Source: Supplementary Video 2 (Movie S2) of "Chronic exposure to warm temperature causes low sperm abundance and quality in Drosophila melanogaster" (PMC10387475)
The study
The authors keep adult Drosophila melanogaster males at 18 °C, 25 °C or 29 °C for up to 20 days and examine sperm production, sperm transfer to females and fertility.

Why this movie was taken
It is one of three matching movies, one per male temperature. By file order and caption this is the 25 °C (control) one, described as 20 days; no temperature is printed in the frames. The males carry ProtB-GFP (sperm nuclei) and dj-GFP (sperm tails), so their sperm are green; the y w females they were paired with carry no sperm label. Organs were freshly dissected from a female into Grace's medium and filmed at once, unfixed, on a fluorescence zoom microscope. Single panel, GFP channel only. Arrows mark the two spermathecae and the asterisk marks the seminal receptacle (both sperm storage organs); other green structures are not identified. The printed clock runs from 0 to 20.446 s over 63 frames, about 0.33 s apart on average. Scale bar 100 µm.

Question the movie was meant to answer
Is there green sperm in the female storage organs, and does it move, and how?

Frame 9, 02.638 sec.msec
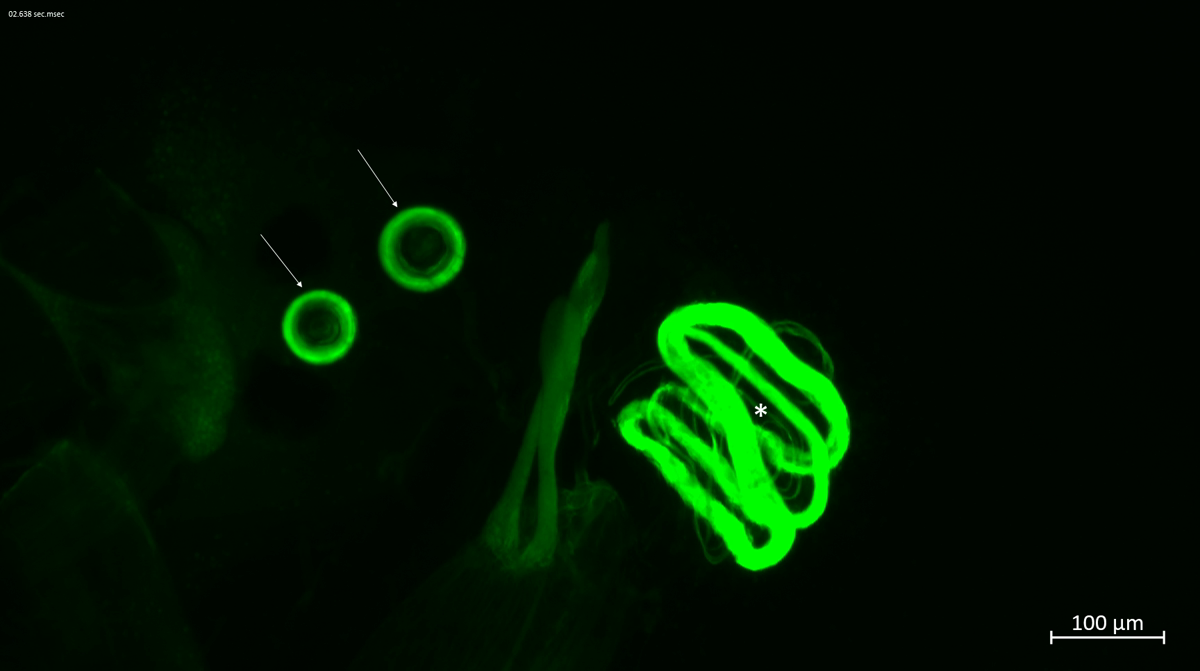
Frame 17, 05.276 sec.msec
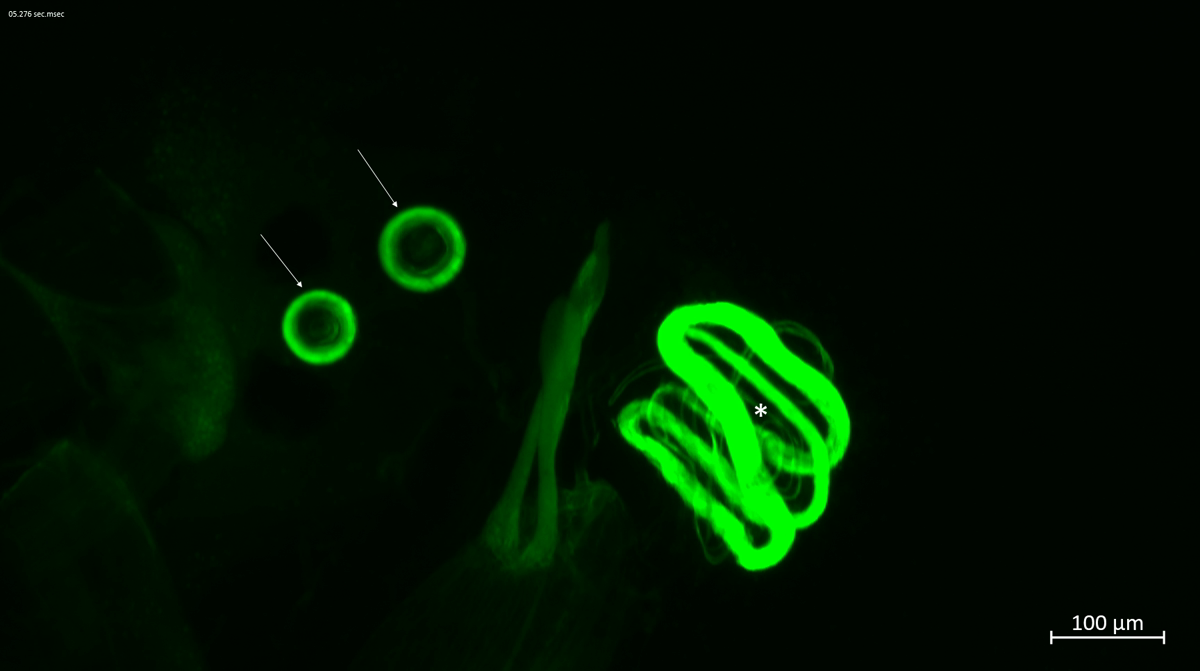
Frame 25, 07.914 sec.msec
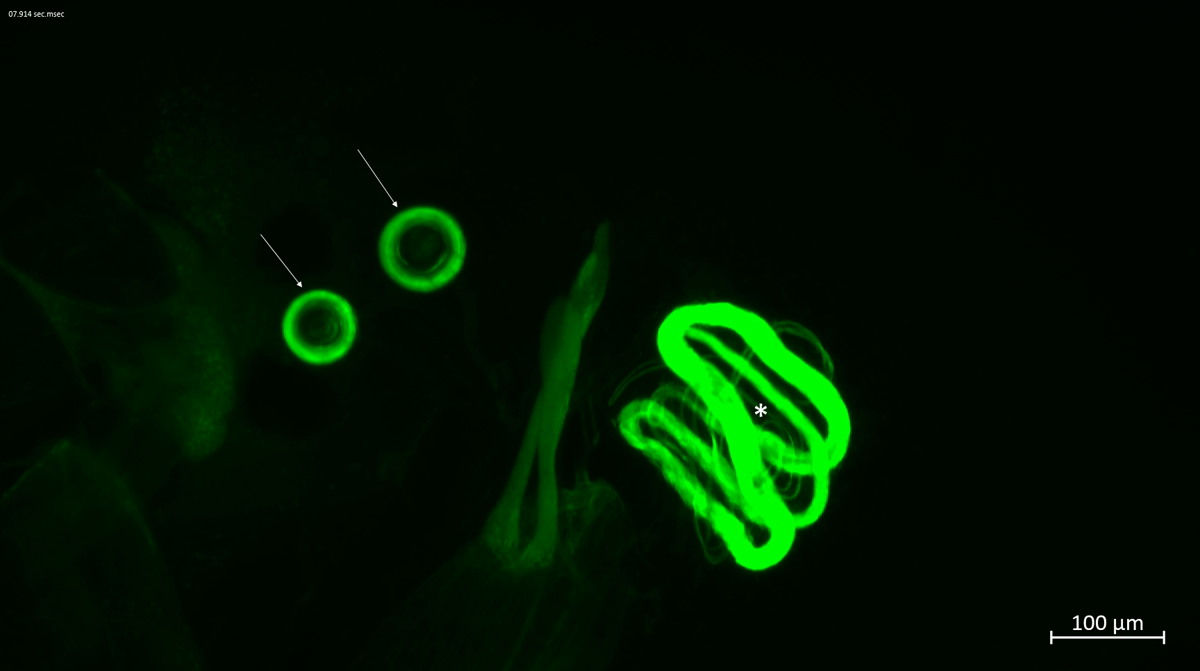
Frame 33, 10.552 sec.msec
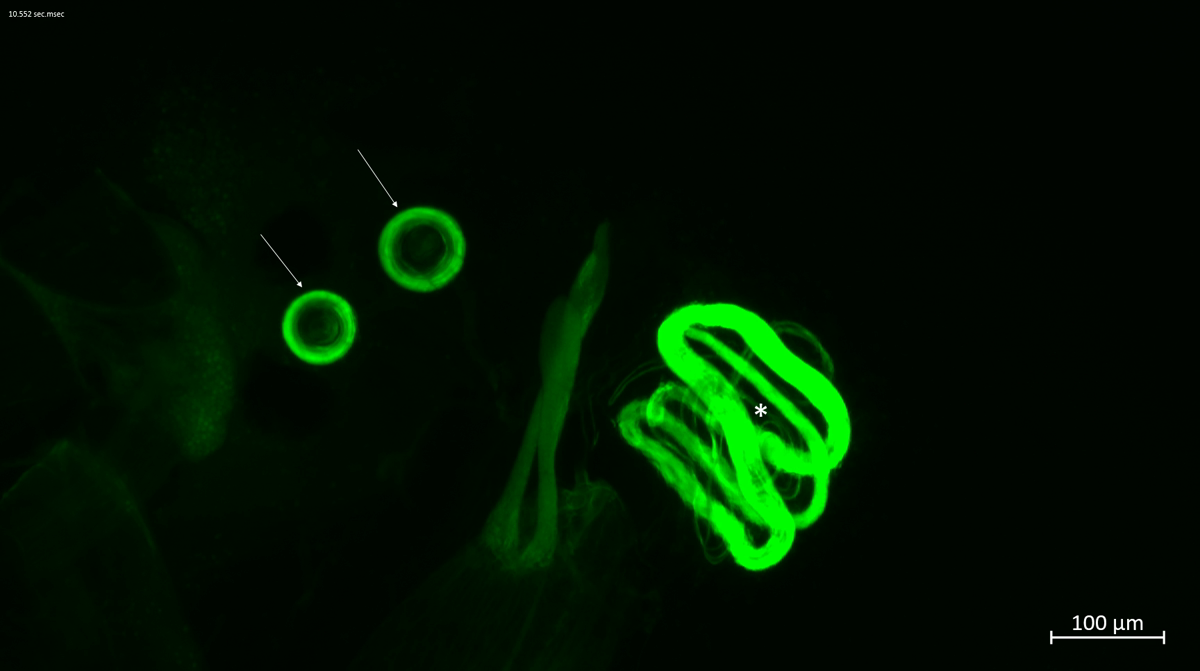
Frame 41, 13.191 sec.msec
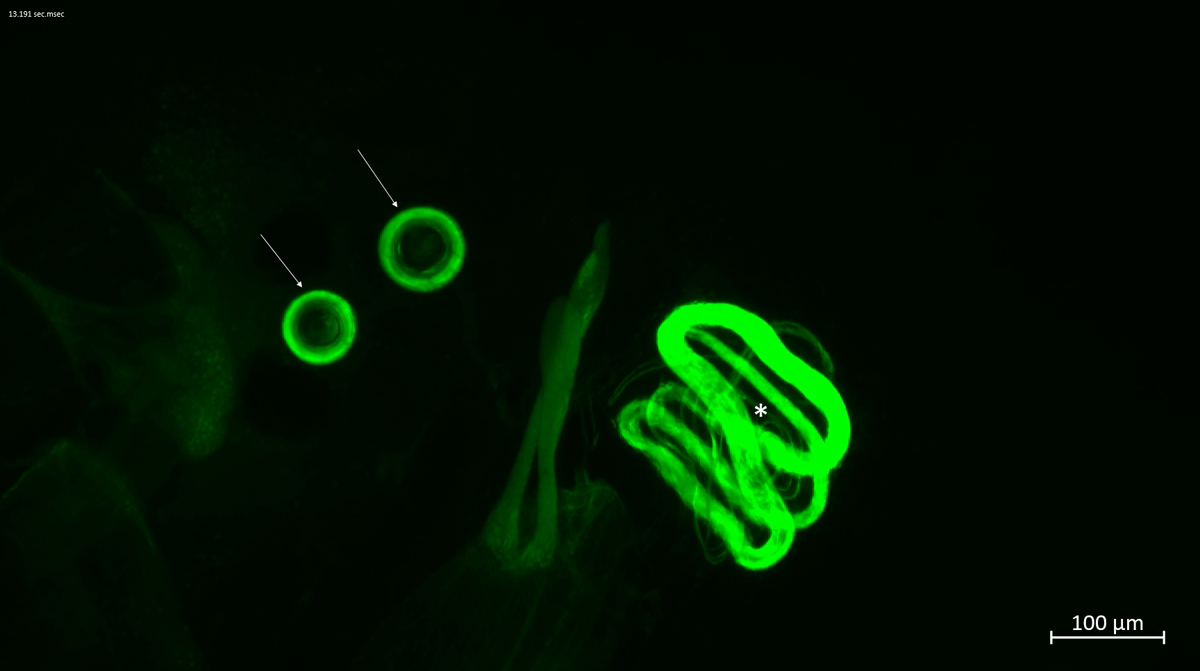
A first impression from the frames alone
A single fast surge of packed sperm along one stretch of tubule. Seen: the short loop fills within two or three frames from its outer-bend end. The inner loop then fills in order around its upper bend over about a second. The notes put this front at about 50 µm/s, several times faster than the patch drift in the slender limb, and it happens only once in 20 s. Neighbouring tissue does not move. Inference: the two loops are one stretch passing beneath the thick limb, and the sperm mass moved in bulk. The cause could be a circular-muscle pulse in the freshly dissected organ, or a collective release of aligned, self-propelled sperm. The background describes neither.

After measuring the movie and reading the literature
Stored fly sperm shift in fast local surges
In one female, green sperm refilled a thinly filled bend of the sperm-storage tube behind one sharp moving edge at about 37-50 micrometres per second, but another fast fill occurs in the same 20-second film and the cause was not tested, so this is probably ordinary restless movement of packed live sperm.

What could not be tested comes first. These files carry no muscle label, no immotile sperm and no depth information, so the motor is unknown, and local refocusing cannot be fully separated from transport.

The seminal receptacle is a long blind tube in which a female fly keeps most of her sperm. Here sperm are green and the female is not, so brightness reports roughly how much sperm fills each stretch until the image saturates.

One real event, in one of three movies, sits at the named frames. The faint inner loop brightens in order round its upper bend between frames 25 and 30. The edge advances at 37-50 µm/s and stands far above a time-shuffled null, 27.2 against 10.7, the highest score of ten traced paths. The clock is even and other organs hardly move. Order is imperfect at both ends, and thin arcs close to the receptacle change sharpness by 8-12% while the spermathecae stay within 2%.

The story built around it needs changing. The short loop below the asterisk fills in two steps, at frames 20-22 and 26-28, after slowly draining. Its second filling overlaps the inner-loop front in time, so one front cannot have passed from one to the other in those frames. Nor is the event solitary: the thick limb fills quickly at frames 9-13, and the inner loop was equally bright at frames 4-6 before it drained. Across the receptacle, frames 25-26 are among the busiest but are matched at frames 7-9 and 18-19. Neither of the two other movies shows a clean front; Video 3 shows continual rearrangement, with scan hits only just above the null, and Video 1 only weak hits.

The likeliest reading is ordinary: crowded motile sperm in a partly filled tube drain and refill locally. A pulse of the tube's circular muscle is the main rival. Limb outlines beside the event vary by about 1.3 µm or less, which gives no support for a squeeze, yet much of the tube is hidden or saturated. The receptacle also fades overall, so losses elsewhere do not prove transfer.

The source paper says only that motility is normal, including in this receptacle; Figure 6 shows still spermathecae. The nearest paper opened describes mass movements of packed sperm caused by organ contraction in the male seminal vesicle; another mentions receptacle peristalsis as unresolved. What is left as new is one measured front in the female organ. It is modest, and mainly a prompt for faster, unsaturated, sectioned recordings with labelled muscle.

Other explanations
A. Circular-muscle pulse pushing the sperm: about 25%. For: order, single direction, near-simultaneous fronts in both loops, and a thick-limb fill of 20-40 µm in one frame. In Video 3 a bright outline varies 13.8-34.4 µm near one end, but this follows sperm fill as well as wall. Against: no narrowing of more than about 1 µm measured beside the event; neighbouring organs static. The wall carries no label, so this is not excluded.
B. Local height change or rotation of the sperm bundle in the widefield image: about 12%. For: no optical sectioning, the bright band follows the outer wall, nearby thin arcs change sharpness by about 8-12%. Against: spermathecae stay equally sharp and the front progresses over about 50 µm.
C. Noise, saturation or clock artefact: about 3% for the left loop; saturation does make short-loop and thick-limb timing unreliable.
D. One continuous surge from short loop to left loop in frames 25-31, as first written: came out against it on timing. The earlier frame 20-22 step could have fed the left loop, but that is only inferred, and the second short-loop step has no later left-loop rise to match.

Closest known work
Nearest: PMC10786823 (opened): mass movements of packed fly sperm from contractions of the whole organ, with beating tails but little head progress. Differs: male seminal vesicle, no front speed in the passages read.
PMC10847118 (opened): female seminal receptacle, circular muscle, and peristaltic contractions mentioned as still to be understood. Differs: anatomy, no surge measured in the passages read.
PMC3098850 (opened): live labelled sperm in the same organ swim tail-first. Differs: single sperm, not bulk fronts; speeds are for the uterus.
PMC3210755 (opened): receptacle sperm lose motility and clump after gland-cell ablation. Differs: no surge.
PMC5765343 (opened): sperm motion after dissection into Ringer's. Differs: outside the organ.
PMC5908526 (search abstract only): simulated sperm suspensions with collective motion.
Left as new: only a measured local front speed in the female receptacle, from one event.

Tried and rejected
Single surge across the joined path: timing came out against it. Drift, duplicate frames, uneven clock: rejected. Whole-field defocus: rejected on spermathecae, but local focus change is not. Linear speed of the thick-limb fill: fit failed (r -0.61), so neither that value nor the scan's -50 µm/s is claimed. Widths on the short loop and left-loop top follow filling, not wall, so not used. The scan step joining the two loops (frame 24, 10.5) is below its null of 10.7. The claim that the front is several times faster than patch drift in the slender limb was not tested.

